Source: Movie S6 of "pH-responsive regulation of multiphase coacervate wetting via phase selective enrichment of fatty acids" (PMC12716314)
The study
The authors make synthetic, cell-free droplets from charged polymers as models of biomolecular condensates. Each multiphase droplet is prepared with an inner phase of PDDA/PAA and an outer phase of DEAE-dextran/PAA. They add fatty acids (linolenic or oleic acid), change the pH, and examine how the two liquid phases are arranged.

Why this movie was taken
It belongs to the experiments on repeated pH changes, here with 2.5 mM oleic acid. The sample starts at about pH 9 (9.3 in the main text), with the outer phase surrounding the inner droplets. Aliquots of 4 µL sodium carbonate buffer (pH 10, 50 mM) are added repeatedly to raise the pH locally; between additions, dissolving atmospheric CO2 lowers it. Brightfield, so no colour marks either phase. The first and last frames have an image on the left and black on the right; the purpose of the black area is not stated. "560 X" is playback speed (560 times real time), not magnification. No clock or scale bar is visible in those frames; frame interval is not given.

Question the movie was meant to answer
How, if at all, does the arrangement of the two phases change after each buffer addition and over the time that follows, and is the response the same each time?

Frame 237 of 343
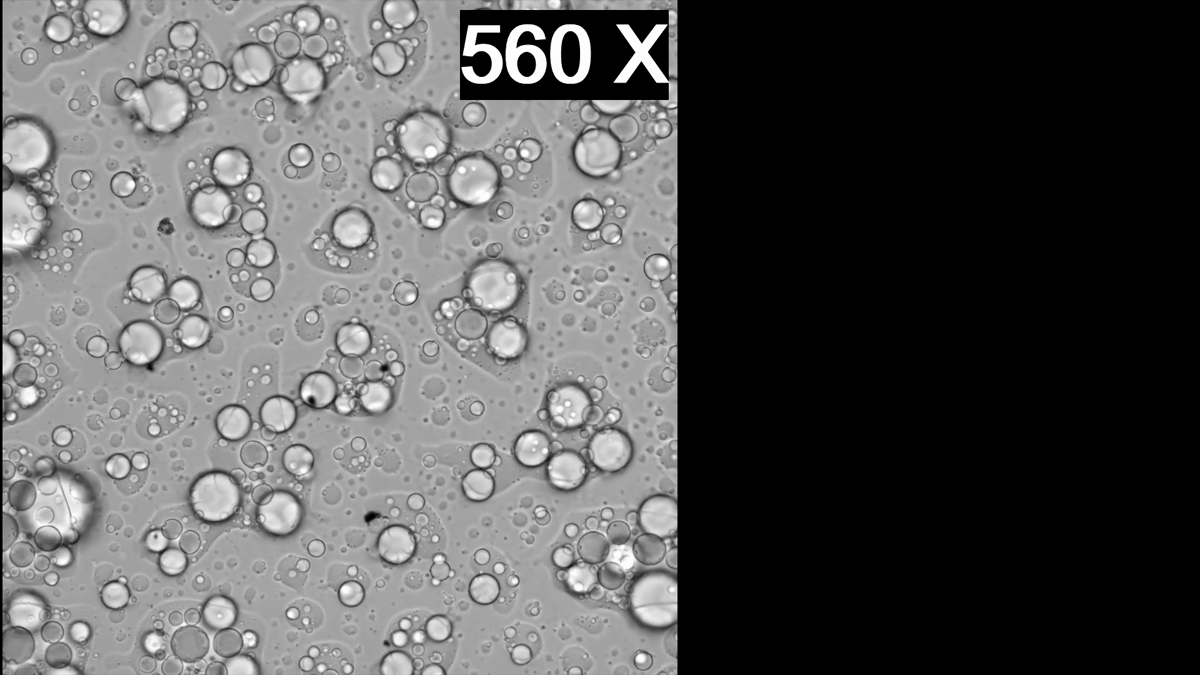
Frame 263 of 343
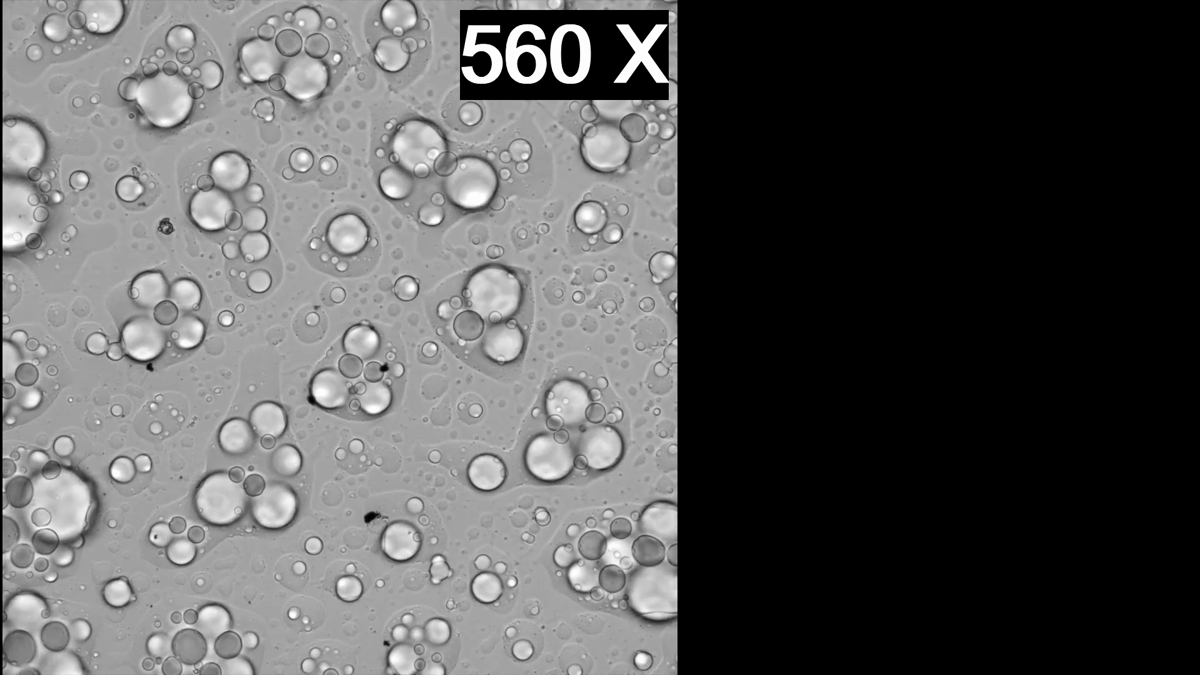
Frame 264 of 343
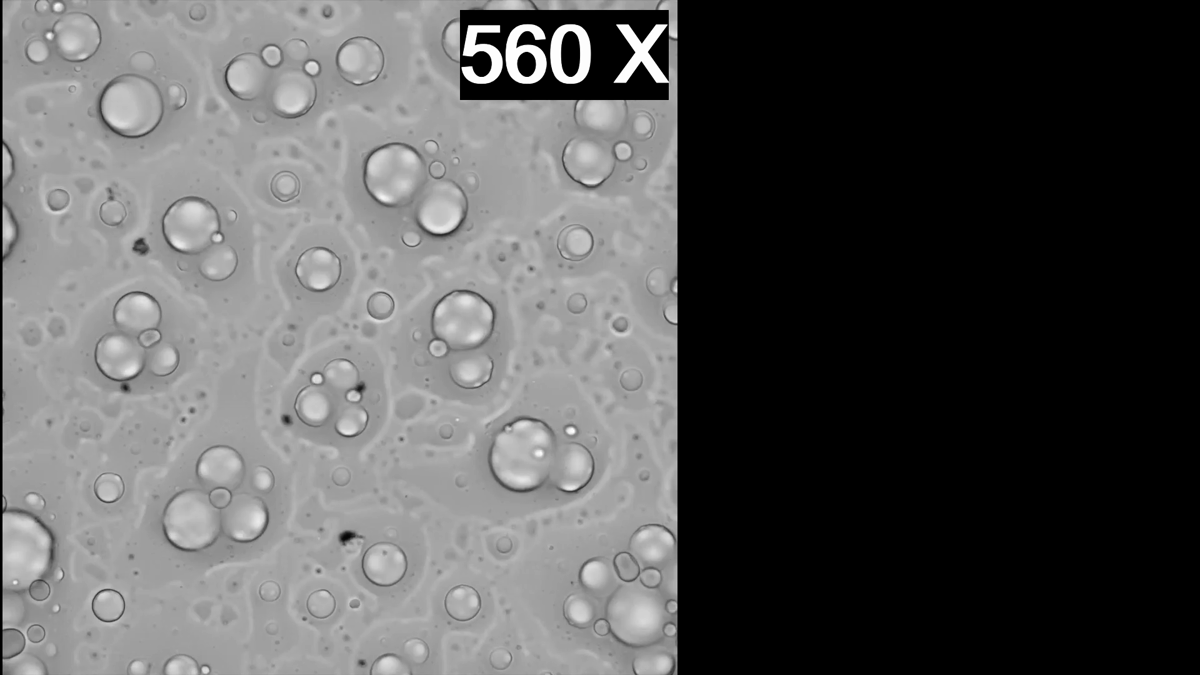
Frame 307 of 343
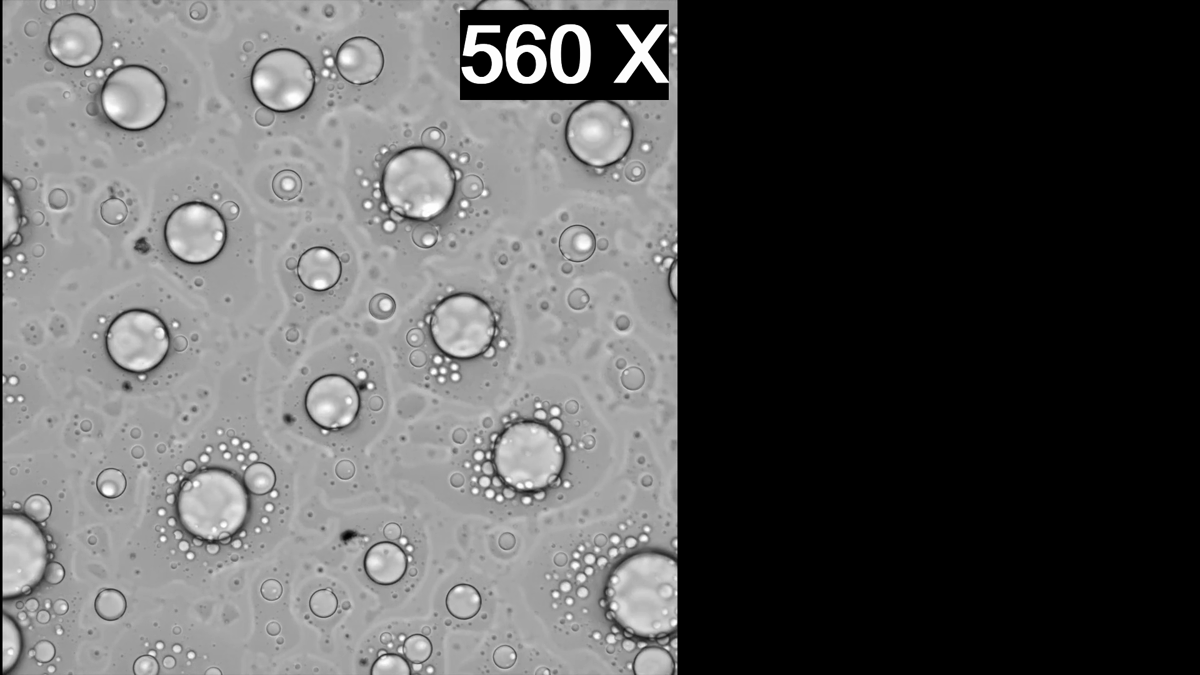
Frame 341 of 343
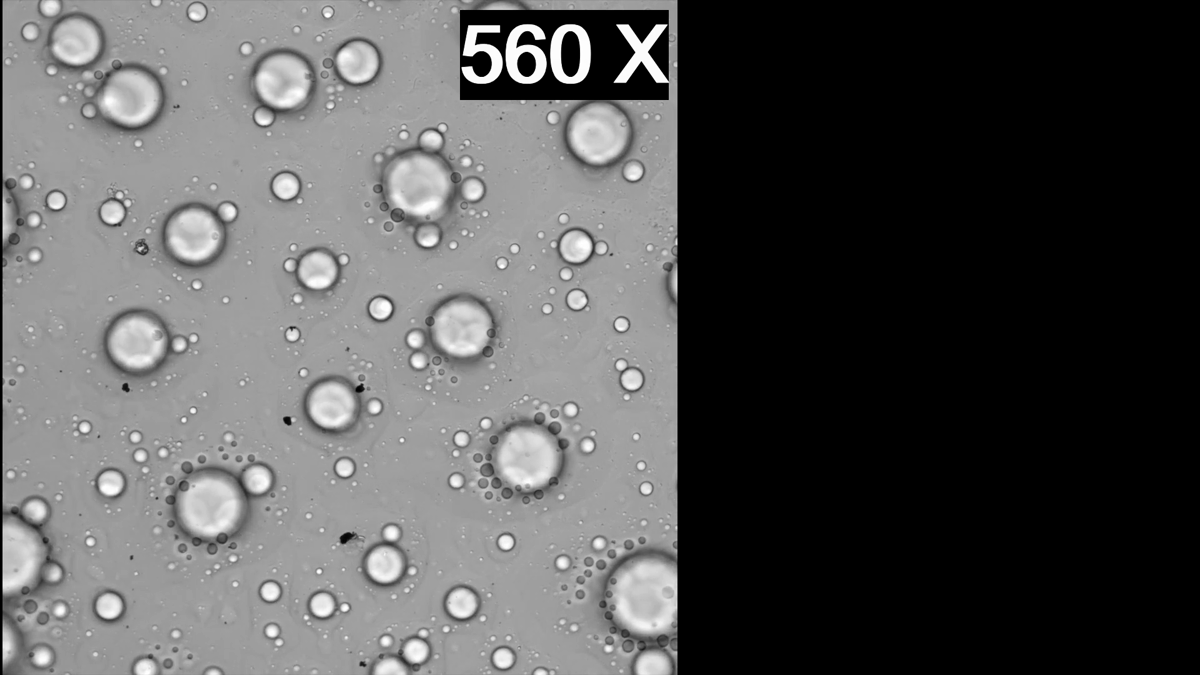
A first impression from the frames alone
Dark, low-index-looking bodies imply that an almost invisible outer-phase pool still surrounds the last large droplets. Seen: after the last separation, many small bodies ring the large droplets. As focus drifts, many of them turn dark by frames 331-341, while isolated satellites nearby turn bright. Inference: if opposite contrast means opposite refractive-index steps, the dark bodies are poorer in polymer than their surroundings. They could not then be free droplets in water and must sit inside a polymer-rich liquid too thin or too closely index-matched to see. The outer phase would then be flattened and full of vacuoles at the end, not lost, which changes the explanation of fatigue: the material is present but does not climb back over the inner droplets. Differences in height could produce the same contrast.

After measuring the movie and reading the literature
Dark end-stage spots are probably vacuoles in leftover liquid
In one movie, after the last buffer addition, small spots concentrated around three of 19 large synthetic droplets reverse their light-dark contrast in the opposite direction to nearby free droplets when the focus appears to shift, so they are most likely watery bubbles inside a thin layer of outer liquid that is still present there.

When base is added, the outer liquid of these two-phase droplets fills with small inclusions as it retreats from the inner droplets. The question is what the small bodies around the last large droplets are. No label, z-stack or refractive-index measurement exists for this movie, so their identity rests on optics and context.

The observation holds. All 28 bodies that are dark at frame 341 had fallen in contrast since 307 (median +60 at 311, -33 at 341), while all 104 that are bright had risen (-5 to +67). Those sets were chosen by final sign. In a sign-blind set from frame 309 the split is weaker: of 142 bright bodies 68 became dark, 24 stayed bright and 50 ended near zero; of 125 dark bodies 64 became bright, 16 stayed dark and 45 ended near zero. Distance from a large droplet did not separate those that reversed.

The best evidence is a single frame interval, 324-325, in which 28 of 28 ring bodies dimmed and 99% of satellites brightened. The step at 303-304 ran the other way; those at 287-288 and 291-292 were weak or mixed. I read the clean steps as refocusing, although focus was not recorded. Height alone should not reverse the direction of change, so the two classes probably have opposite refractive-index steps. The dark bodies would then sit in a polymer-rich host (inference).

A host is visible. With stretched contrast, pool outlines surround these clusters until about frame 333 and a faint patch remains at 343. The bodies appear there between 270 and 276. An inclusion in an earlier, clearly bounded pool darkens likewise. In S1 and S5 similar bodies look like holes in the red outer phase, by eye and with linolenic acid. S7 shows outer-phase vacuoles in brightfield. I put vacuoles in residual outer phase at about 0.85, for the three droplets concerned.

The interpretation goes too far. Dark bodies are numerous at only 3 of 19 large droplets and absent from 13. Persistence of outer phase also does not overturn the account of fatigue: the authors blame accumulated buffer, with pH staying high or ionic strength rising, and their linolenic acid images show outer phase at the end. The cause of fatigue is untested here.

The paper reports outer-phase vacuolization, and Fig. S20 appears to show this cluster. What is left as new is the contrast reversal and the end-stage reading for oleic acid. The Fig. S20 caption says further additions did not cause dewetting, yet its last panel is in the dewetted row and fresh vacuoles appear after frame 264. Vacuoles in coacervates are well known, so the interest is modest.

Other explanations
1. Same-index droplets at different heights. FOR: contrast depends on focus; 24 of 142 bright bodies kept their sign; there is no z-stack. AGAINST: the two classes cross zero in opposite directions and step oppositely at 303->304 and 324->325; height should shift the curve, not reverse its slope. About 0.07.
2. Vertical movement, or index change as the solution changes, after 311. FOR: the change from 311 to 324 is gradual, focus was not recorded, and debris sharpness was inconclusive. AGAINST: abrupt one-frame steps in both senses. About 0.03 as sole cause.
3. Shadow or lens effect of the large droplet. FOR: final dark bodies cluster near large droplets. AGAINST: bright satellites touch the same droplets and some dark bodies lie clear of the rim. About 0.02.
4. Small inner-phase or oleic acid droplets in the pool. FOR: no label here. AGAINST: inner-phase droplets show the same sign as the bright satellites; oleic acid would be high-index (established knowledge); fluorescence movies with a different fatty acid show holes. About 0.03.

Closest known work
NEAREST, opened: PMC12716314 (source). Same: outer-phase vacuolization on base addition, and Fig. S20 appears to show these bodies. Left as new: their contrast reversal, and the reading that outer phase persists with vacuoles at the end of the oleic acid run.
PMC9828839 (opened, vacuole passage): multiphase coacervates; vacuoles as aqueous phase surrounded by phase-separated material, linked to osmotic pressure and frequent during dissolution. Same kind of structure; chemically fuelled, no buffer cycles or fatigue.
PMC10275875 (opened, passages): dilute vacuoles form, grow and burst in DNA droplets; different material and trigger.
PMC8179374 (opened, passages): DEAE-dextran coacervates and multiphase droplets under enzyme-driven pH change; no vacuole passage returned.
PMC4756681 (not opened, abstract opening only): repetitive vacuolarization of coacervates in an electric field.
PMC12232295 (not opened, abstract opening only): interfacial protein controls multiphase wetting.

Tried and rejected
A first blob detector picked up halos of large droplets and was discarded, replaced by shape-filtered segmentation and a sign-blind start at frame 309. Debris sharpness as a focus gauge was inconclusive. Distance to a large droplet did not separate reversing from non-reversing bodies in the sign-blind set. Measuring red fluorescence in S5 holes failed on a software error and was not repeated. Pool area and outer-phase loss were not measured.

